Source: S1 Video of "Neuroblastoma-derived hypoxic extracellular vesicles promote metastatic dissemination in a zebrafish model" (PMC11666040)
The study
The authors collect extracellular vesicles (EVs, small membrane-bound particles) released by human neuroblastoma cell lines grown in normal or low oxygen, inject them into the circulation of zebrafish embryos, and test what they do to host cells and to later-injected tumour cells.

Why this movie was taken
It is part of the basic description of injected EVs in a living embryo. A Tg(gata1:dsRed) embryo, whose red blood cells are red, was anaesthetised and injected at 48 h post fertilisation in the Duct of Cuvier with EVs labelled with the dye DiO (green). According to the text, the EVs came from cells in normal oxygen and imaging began immediately after injection; the cell line is not stated. The view is the caudal hematopoietic tissue, a highly vascularised region of the tail. Single panel, confocal, 25X; the grey background appears to be transmitted light. Yellow is where red and green signals overlap. Scale bar 10 µm. Frame interval and total duration are not given.

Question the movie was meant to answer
Where are the labelled EVs in this region, and how do they behave over time relative to the blood cells?

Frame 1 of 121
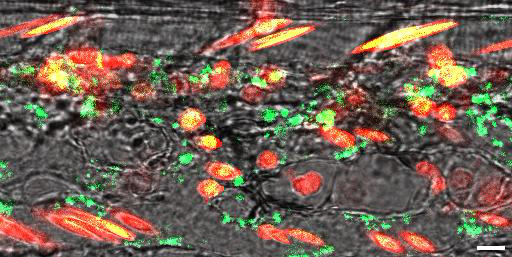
The caudal hematopoietic tissue is a temporary blood-forming niche in the embryo's tail, where the caudal artery feeds a honeycomb of slow venous channels lined by endothelium and supported by stroma, macrophages and developing blood cells. Gata1:dsRed marks the erythroid cells, and DiO marks the membranes of the injected tumour EVs. In other zebrafish studies, venous endothelial cells here act as scavengers and, with patrolling macrophages, clear nanoparticles and EVs from blood. The movie asks whether these EVs travel with the erythrocytes or stay behind.

Circulation is running. Erythrocytes in the dorsal vessel, probably the artery, and in the ventral vein are drawn into slanted streaks, some over 30 µm long, because they move during the scan; the opposite slants fit opposite flow. Rounder erythroid cells in the plexus between them are slower or resting.

EVs have already reached the tail and mostly gather as irregular clumps in the plexus and along venous walls, with few in the artery. Single EVs are too small to resolve, so these clumps are probably aggregates stuck to, or taken up by, wall cells or macrophages. DiO-channel signal filling the brightest erythrocytes may be dsRed bleed-through, so overlap alone does not show EV binding.

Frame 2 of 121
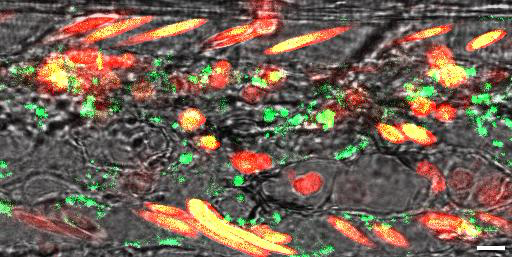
The EVs and the erythrocytes are now clearly behaving as separate populations: blood cells move on while most EV clumps hold their positions. In the artery and the ventral vein, erythrocyte streaks have been replaced or shifted, so flow continues between frames, though individual cells cannot be matched. In the mid-plexus, two erythroid cells beside a bright EV clump have left their positions and another pair now lies just above it, yet the clump stays put. That argues against erythrocytes carrying it and fits anchoring to the vessel wall or to a resident cell. One interval cannot separate surface adhesion from uptake by venous endothelium or macrophages.

Not all erythroid cells are moving. The rounded pair nearby, the dorsal cluster and cells in the ventral pockets stay in place, probably lodged in slow channels or still developing in the niche. Arriving venous erythrocytes also fill with DiO-channel signal, which again fits dsRed bleed-through better than bound EVs.

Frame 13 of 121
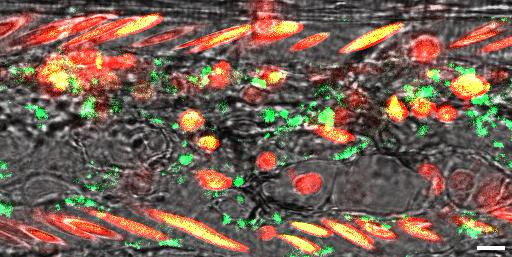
The EV clumps stay anchored while erythrocytes squeeze past them through the plexus, a stronger test of attachment than fast flow alone. Near the artery at one end of the field, two bright erythroid cells separate around an EV clump. One becomes indented, and a teardrop-shaped cell, probably the same one, then lies on the clump's ventral side beside two resting cells. The clump does not follow. Erythrocytes also pass intermittently along the mid-plexus channel without displacing the elongated EV deposit on its wall. EV spots seen after cells leave were probably hidden beneath them rather than newly arrived.

This fits firm adhesion to, or uptake by, endothelium or macrophages; no clump moves as it would on a crawling macrophage, though the time span is unknown. Many erythrocytes show DiO-channel signal in their centres inside a dsRed-only rim. EVs bound to the surface should favour the rim, so bleed-through remains likelier.

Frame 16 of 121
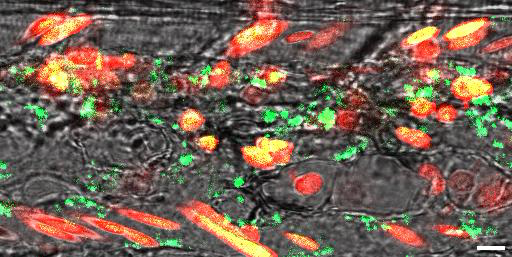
The plexus keeps working as a slow side-route for erythrocytes, and its traffic rearranges while the EVs stay fixed. In the mid-plexus channel, the erythrocyte touching a compact EV clump leaves and others pass or pause there. By this frame, several crowd together slightly dorsal to the clump, covering or displacing a round cell that had been resting nearby. A narrow or low-flow junction probably makes them queue, although the sampling is too coarse to show which way each one travels. The clump does not shift through these changes.

Near the artery, the teardrop-shaped erythrocyte has moved on, leaving its two resting neighbours and the EVs behind. The cell against another mid-plexus clump has also gone, again without taking the clump along.

Brief contact therefore does not visibly pull EVs off, which fits strong attachment or uptake by wall cells or macrophages. No clear new EV deposits appear, so most capture visible here probably preceded this interval.

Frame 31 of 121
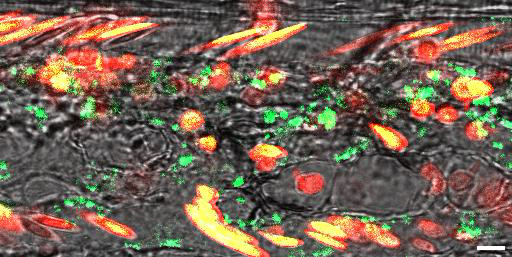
A resting erythroid cell lets go of its site in the mid-plexus while the EVs beside it stay attached. This round cell sat against the large compact EV clump for most of the interval, then edged away and was gone before a train of three erythrocytes passed between the clump and the elongated wall deposit. A similar round cell then appears farther along, below the resting pair, and next over another EV patch, about 45 µm from the start. If it is the same cell, it has been carried or rolled away from the ventral vein, the first hint of which way this channel runs. The clump keeps its place and shape, so even prolonged contact does not transfer a visible share of it.

The departing cell showed almost no DiO-channel signal despite that contact, whereas brighter cells in transit do, which again favours bleed-through.

At the junction, the earlier queue cleared and re-formed around a round cell that was therefore covered, not displaced. Plexus flow thus looks intermittent, with cells lodging and releasing, while EV retention probably depends on wall cells or macrophages.

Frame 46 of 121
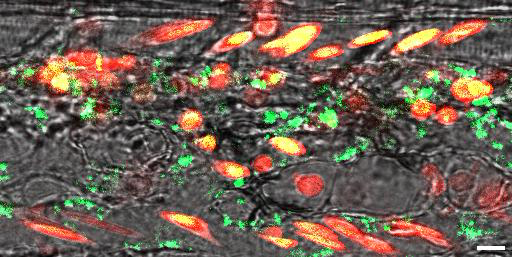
The plexus now shows which way it carries erythrocytes: up from the ventral vein, through the junction and mid-plexus, with a second supply from the artery. Moving cells in the mid-plexus are slanted by the scan like those in the vein and opposite to those in the artery, so the channel probably runs with the vein, headward. Slow cells agree. One seems to rise from the vein at the channel's ventral mouth over about three frames, and the round cell over the EV patch near the resting pair moves on in the same sense and leaves. A round cell long held at the artery's ventral edge goes just as a similar, brighter one appears in the plexus and then beside the resting pair, which suggests an arterial inlet. At this age the caudal vein is still being pruned from a network with vascular loops (PMC8318303), so a side-loop off the vein is plausible.

Arterial streaks vary from long to compact, probably with the heartbeat. The round junction cell stays lodged, within a few micrometres, through repeated traffic. The uncovered EV patch and a small EV clump at the ventral mouth remain, again favouring anchorage to wall cells or macrophages over erythrocyte carriage. No distinct new deposit or loss is visible.

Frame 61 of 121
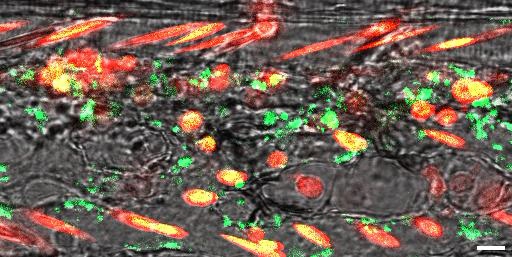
The plexus takes erythrocytes from the vein in bursts, and an arriving cell shifts one that seemed firmly lodged. One erythroid cell briefly bridges the artery's ventral edge and the plexus above the resting pair, probably caught entering through the arterial inlet. The channel then nearly empties before several erythrocytes pass the junction and the gap between the compact EV clump and the wall deposit. At the ventral mouth one bright cell creeps about 12 µm out of the vein toward the junction over four frames, direct support for vein-to-plexus flow. Uneven entry, set by heartbeat and local resistance, could produce such bursts.

A second cell comes to lie against the vein side of the round junction cell, which in the next frame sits about 7 µm farther along the channel, then settles about 5 µm off. A collision or the pressure behind it probably pushed it downstream. In the same two intervals a round cell at the venous wall steps about 7 µm the other way, against the venous stream, so the two may share a flexible support or respond to one local pressure change.

EV deposits beside all this traffic keep their places, so their hold outlasts that of these erythroid cells, favouring strong adhesion or uptake by endothelium or macrophages.

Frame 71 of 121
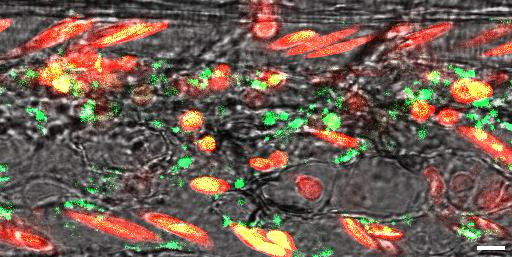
The plexus draws another burst of erythrocytes from the vein, but the cell lodged at its junction now holds its ground. After its recent push downstream this round cell varies by only about 3 µm while others cover it or press against it at least three times, ending with a neighbour at its vein side. The channel's side pocket or wall probably offers more than one stable resting place. At the ventral mouth, cells bunch briefly and clear, one or more erythrocytes occupy the spot against the small EV clump for about five frames, and later a bent file bridges vein and channel. Entry from the vein therefore looks uneven. Farther along, the mid-plexus empties and refills.

At the artery's dorsal edge, a round erythroid cell also stays at the mouth of what is probably an intersegmental vessel while arterial traffic passes, so even beside fast flow some cells are held.

EV deposits along the route remain fixed, including the small one under prolonged contact. In the artery, DiO-channel signal is strong in brighter, compact erythrocytes but weak in the dimmer streaks of the current frame; this suits dsRed bleed-through, though it cannot exclude some EV binding.

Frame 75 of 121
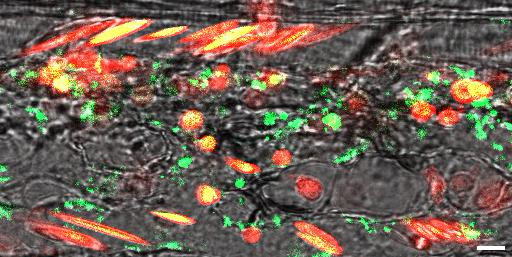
The vein feeds a packed train of erythrocytes into the plexus, the clearest view yet of how this channel fills. Cells first string out between the ventral mouth and the junction. They then form a nearly continuous file that bends out of the venous stream, deforming as they crowd through. In the next frame the mouth is clear and three bright cells are bunched beyond the junction, beside the compact EV clump, and by the current frame only a few cells occupy the lower route. The order, mouth first and mid-plexus next, fits the train moving away from the vein, with bursts probably set by heartbeat and crowding, though individual cells cannot be matched.

The train covers the small EV clump at the mouth, which reappears in place, so even crowded passage does not dislodge it. The round junction cell is also uncovered where it was, and another rests beneath EV deposits at the venous edge.

Long arterial streaks now carry strong DiO-channel signal in their cores, so this tracks dsRed brightness rather than cell compactness, again favouring bleed-through.

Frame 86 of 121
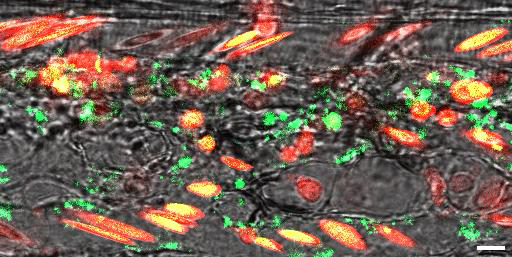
A slow erythroid cell enters from the vein, reaches the cell lodged at the plexus junction and the two move off downstream together, while the EVs beside them stay put. The junction cell first stays near its niche as a bright group of erythrocytes crowds over it and clears. A dim round cell meanwhile climbs from the ventral mouth over several frames and comes to lie against it. With the channel almost empty, the two form a stack that shifts roughly 5-10 µm toward the compact EV clump, the same way as the traffic. A push from behind is the simplest cause; a change in local flow is also possible. The dim cell is much slower than the streaked ones, perhaps because it travels near the wall or at the edge of the focal plane.

Filling then resumes, with cells again at the mouth, at the junction and farther along the channel. A large EV clump on the venous side, earlier hidden by erythrocytes, is exposed in place. EVs thus withstand both bursts and cell-to-cell pushing that moves neighbouring cells, favouring firm adhesion or uptake by wall cells or macrophages.

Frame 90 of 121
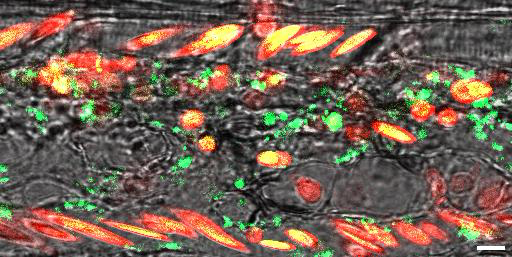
The two erythroid cells stacked in the mid-plexus channel part ways: one is carried on downstream and the other slips back toward its niche. The upper cell, probably the recent arrival from the vein, moves on, slowly then faster, for nearly 20 µm. It brushes the ventral side of the large compact EV clump and ends beside a brighter erythrocyte, dim and probably leaving focus. Its partner creeps up to about 5 µm the other way, against the traffic, toward its old resting place, with brighter erythrocytes passing or lodging against it. A stretched attachment recoiling, or a sheltered wall pocket with its own eddy, would return a cell against the stream; active movement of the dsRed cell cannot be excluded.

The route at the ventral mouth empties while artery and vein stay busy, so entry into this side-loop can pause without circulation stopping.

The EV clump keeps its place after contact with the travelling cell, which carries away no visible DiO signal. EV retention again looks independent of erythroid traffic, whether through wall adhesion or uptake.

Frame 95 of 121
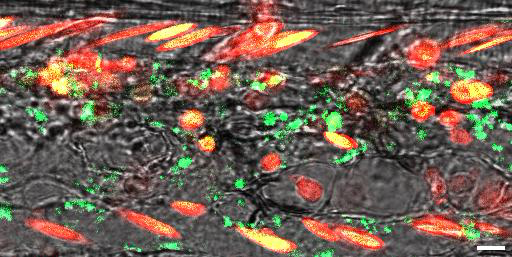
The plexus resumes filling from the vein, and the slow dim erythroid cell keeps travelling along the channel with the traffic. A bright cell reappears at the ventral mouth and in following frames cells lie progressively nearer the junction; the vein then crowds and the lower route clears, so the earlier pause was temporary. Farther along, the dim round cell moves about 35 µm in uneven steps, with a bright streaked erythrocyte overlapping its path, and ends beneath the resting pair near the artery. Being so much slower than the streaked cells, it probably hugs the wall or lies in a slower layer of the same stream, although fusing outlines mean one swap of cells cannot be excluded.

Its former partner holds at the junction while several erythrocytes pass above it, then creeps another 2-3 µm against the flow toward its old niche. Something other than the main stream, perhaps an attachment, is thus setting its position.

An erythrocyte ends against the compact EV clump, which, like the elongated wall deposit, is still at its site. Renewed flow and contact again fail to dislodge the EVs, consistent with adhesion or uptake by wall cells or macrophages.

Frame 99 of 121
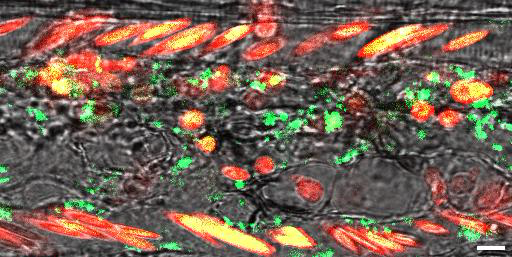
The artery adds to the plexus again, and a cell held at an arterial inlet is probably released into it. A round erythroid cell at the artery's ventral edge lingers and dips slightly, then is gone just as a brighter round cell appears about 20 µm away in the plexus, beside EVs near the resting pair; that cell soon leaves too. If it is one cell, its brightening probably reflects coming into focus, and the stronger DiO-channel signal rises with its dsRed, as bleed-through would.

Other erythrocytes arrive from the vein, appearing at the ventral mouth and then bunching against and over the junction cell. The dim cell beneath the resting pair continues the same way, toward a branching EV deposit at the far end of the channel. Venous and arterial supplies thus probably converge near the resting pair and leave together. The lodged junction cell is covered, then reappears 2-3 µm closer to its old niche, again against the flow.

Streaking erythrocytes briefly cover the branching deposit, which reappears unchanged, so passing blood still does not visibly remove anchored EVs.

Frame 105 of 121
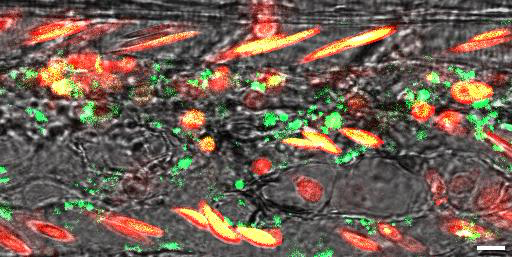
The plexus fills from single passing erythrocytes to a short file, while its anchored EVs and the lodged junction cell hold their places. Cells first cross the mid-plexus channel one or two at a time, and the channel is briefly empty while a cell sits at the ventral mouth and others crowd the vein. Several cells then span the route from the mouth to the compact EV clump. By the current frame the mouth is clear and three or so erythrocytes lie in the mid-plexus, as expected if the file has moved on away from the vein. The artery and vein stay busy throughout, so entry into this side-loop, rather than overall circulation, probably sets the bursts.

A blurred erythroid cell appears at the artery's ventral edge and is gone just as one of the resting pair looks larger and brighter, perhaps because it has landed on its neighbour. This again suggests an inlet there.

One erythrocyte overlaps the edge of the compact EV clump without displacing it. The junction cell, repeatedly covered, shifts by no more than 1-2 µm, so its earlier creep has nearly stopped. EV retention still fits strong adhesion or uptake.

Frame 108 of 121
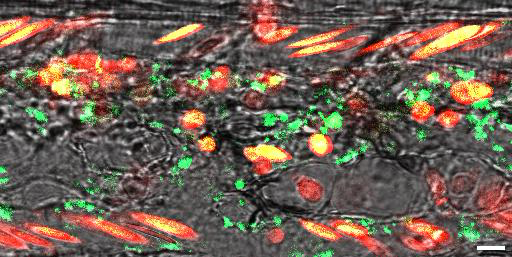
Erythrocytes clear the mid-plexus channel and new ones enter it, and one then seems to slow beside the compact EV clump. The file of three has moved on by the next frame, with a newly arrived cell pressed against the vein side of the lodged junction cell. Two separate streaked erythrocytes then appear, one passing the junction and one ahead of it beneath the clump. By the current frame one cell lies across the junction cell, while the one beneath the clump is nearly round. Because fast cells are drawn out by the scan, this rounding probably reports a local slowdown, although a different, slower cell or a change in orientation is possible. The artery still carries long streaks, so the slowing is probably confined to this channel. The ventral vein packs tightly and then partly clears, suggesting pulsatile flow.

The enlarged member of the resting pair is small and round again, so a second cell probably overlapped it only briefly. The junction cell and EV deposits hold their places. The rounded erythrocyte keeps a DiO-channel core within a partial dsRed-only rim, again favouring bleed-through.

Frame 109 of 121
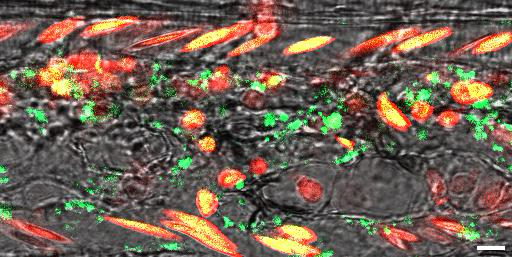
The plexus moves its two mid-channel erythrocytes on and takes two more from the vein, so the slowdown inferred beside the compact EV clump was momentary at most. Both earlier cells have left, the one beneath the clump and the one lying across the junction cell. Two cells now sit at the ventral mouth, one still beside the vein and one against the small EV clump. Given flow away from the vein, these are probably fresh arrivals rather than the earlier pair, which suggests a pulse that clears the channel within one interval, probably driven by the heartbeat. Farther along, one erythrocyte lies next to the resting pair, come either through the arterial inlet or from the channel, and another, only partly in view, by the elongated wall deposit.

The junction cell is uncovered within about 1-2 µm of its old place, so it withstood this pulse. The small EV clump at the mouth, now touched by an arriving cell, neither moves nor visibly changes shape. EVs there still look bound to, or inside, wall cells or macrophages.

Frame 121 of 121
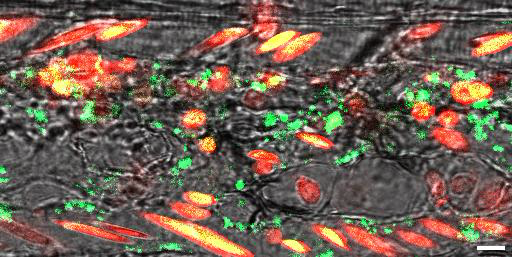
The plexus ends the movie still taking erythrocytes from the vein in bursts past EVs that remain at their sites. Cells at the mouth and junction give way to cells in the mid-plexus, the route briefly empties, and new files follow. Cells appear beside or beneath the resting pair several times, as expected where the venous and arterial supplies probably meet, although matches between frames are uncertain.

The junction cell, which I had thought nearly settled, shifts about 4 µm downstream while cells crowd against it, returns while the channel is quiet, and ends about 2-3 µm off with an erythrocyte pressed against it. If it is one cell, a wall pocket or flexible attachment probably holds it: crowding displaces it with the flow, and it comes back against the flow when the load is off.

Across the movie, EV retention outlasts erythroid lodging. Most visible EVs therefore seem held by the vascular niche rather than carried by erythrocytes. Without endothelial or macrophage markers, adhesion and uptake remain unseparated; freely circulating single EVs could be missed.

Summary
The caudal hematopoietic tissue holds a side-loop of slow channels beside its main vein. Erythrocytes enter this loop from the vein, and probably also through an arterial inlet, and run along it in the same sense as the vein, probably headward. They come in bursts, probably gated by heartbeat and crowding. Times are frame numbers, as the interval is unknown.

At frame 1, EVs already lie in clumps in the plexus and along venous walls, with few in the artery. From frames 2 to 31, erythrocytes squeeze past and leave while the clumps stay. Frames 31-75 reveal the route: cells rise from the vein at a ventral mouth, pass a junction and the mid-plexus, and leave beneath a resting pair; a packed train makes this trip in frames 72-74. In frames 79-95 one slow cell can be followed along most of the route. It meets a cell lodged at the junction, which is displaced downstream and then creeps back. Further bursts follow to frame 121.

EV clumps persist at their sites throughout and the visible amount in the plexus barely changes. The large compact clump is not rigid: it changes outline and shifts about 2 µm along the channel relative to neighbouring deposits, which stay within a few tenths of a micrometre. No distinct new deposits appear, so most visible capture probably preceded imaging.

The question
The movie answers partly. It shows clearly where visible EVs are: clumped in the plexus and along venous walls, sparse in the artery (frame 1 onward). It also shows that they stay while erythrocytes pass; frames 2, 13, 31, 74 and 121 are the best evidence. Most visible EVs are therefore retained rather than carried by erythrocytes.

It does not identify what holds them, because endothelium and macrophages are unmarked, nor whether they are adhered or internalised. In other work, exosomes in zebrafish blood are taken up by macrophages and endothelium of this plexus (reviewed in PMC10924393), and the study's companion movies show EVs at vessel-wall endothelium and inside a macrophage. Some clumps could be dye aggregates, a known problem with lipophilic dyes (PMC10924393). Some EVs could bind erythrocytes, but DiO-channel signal inside bright cells looks more like dsRed bleed-through. Single circulating EVs could be missed, and real-time kinetics cannot be derived.

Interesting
1. The compact EV clump drifts about 2 µm and changes outline, mostly between frames 25 and 95, without leaving its site, while nearby clumps do not move. It could lie in or on a living cell that is remodelling, or aggregate on a flexible wall. Confidence is high for the shift and low for cause, since a slow focus change could alter the outline. Z-stacks in endothelial and macrophage reporter lines, with an endosomal marker, would test this.

2. The lodged junction cell is pushed up to about 7 µm downstream when others arrive (frames 54-55, 82-86) and later returns against the flow (frames 88-102). A lodged cell at the venous wall shifts the opposite way at frames 53-55, and the two positions stay opposed in the few frames where both are clear. A shared elastic support or a common pressure change could explain this; active movement is less likely. Confidence is high for the displacements and low for cause. Fast volumetric imaging with labelled endothelium, before and during brief cardiac arrest, would help.

3. Some erythroid cells stay at fixed sites beside flowing blood, including the dorsal cluster throughout. They may be developing cells held by the niche, or cells trapped by narrow channels. Confidence is high that they stay and low on identity. Photoconversion with progenitor markers, plus adhesion-blocking treatment, could separate these.

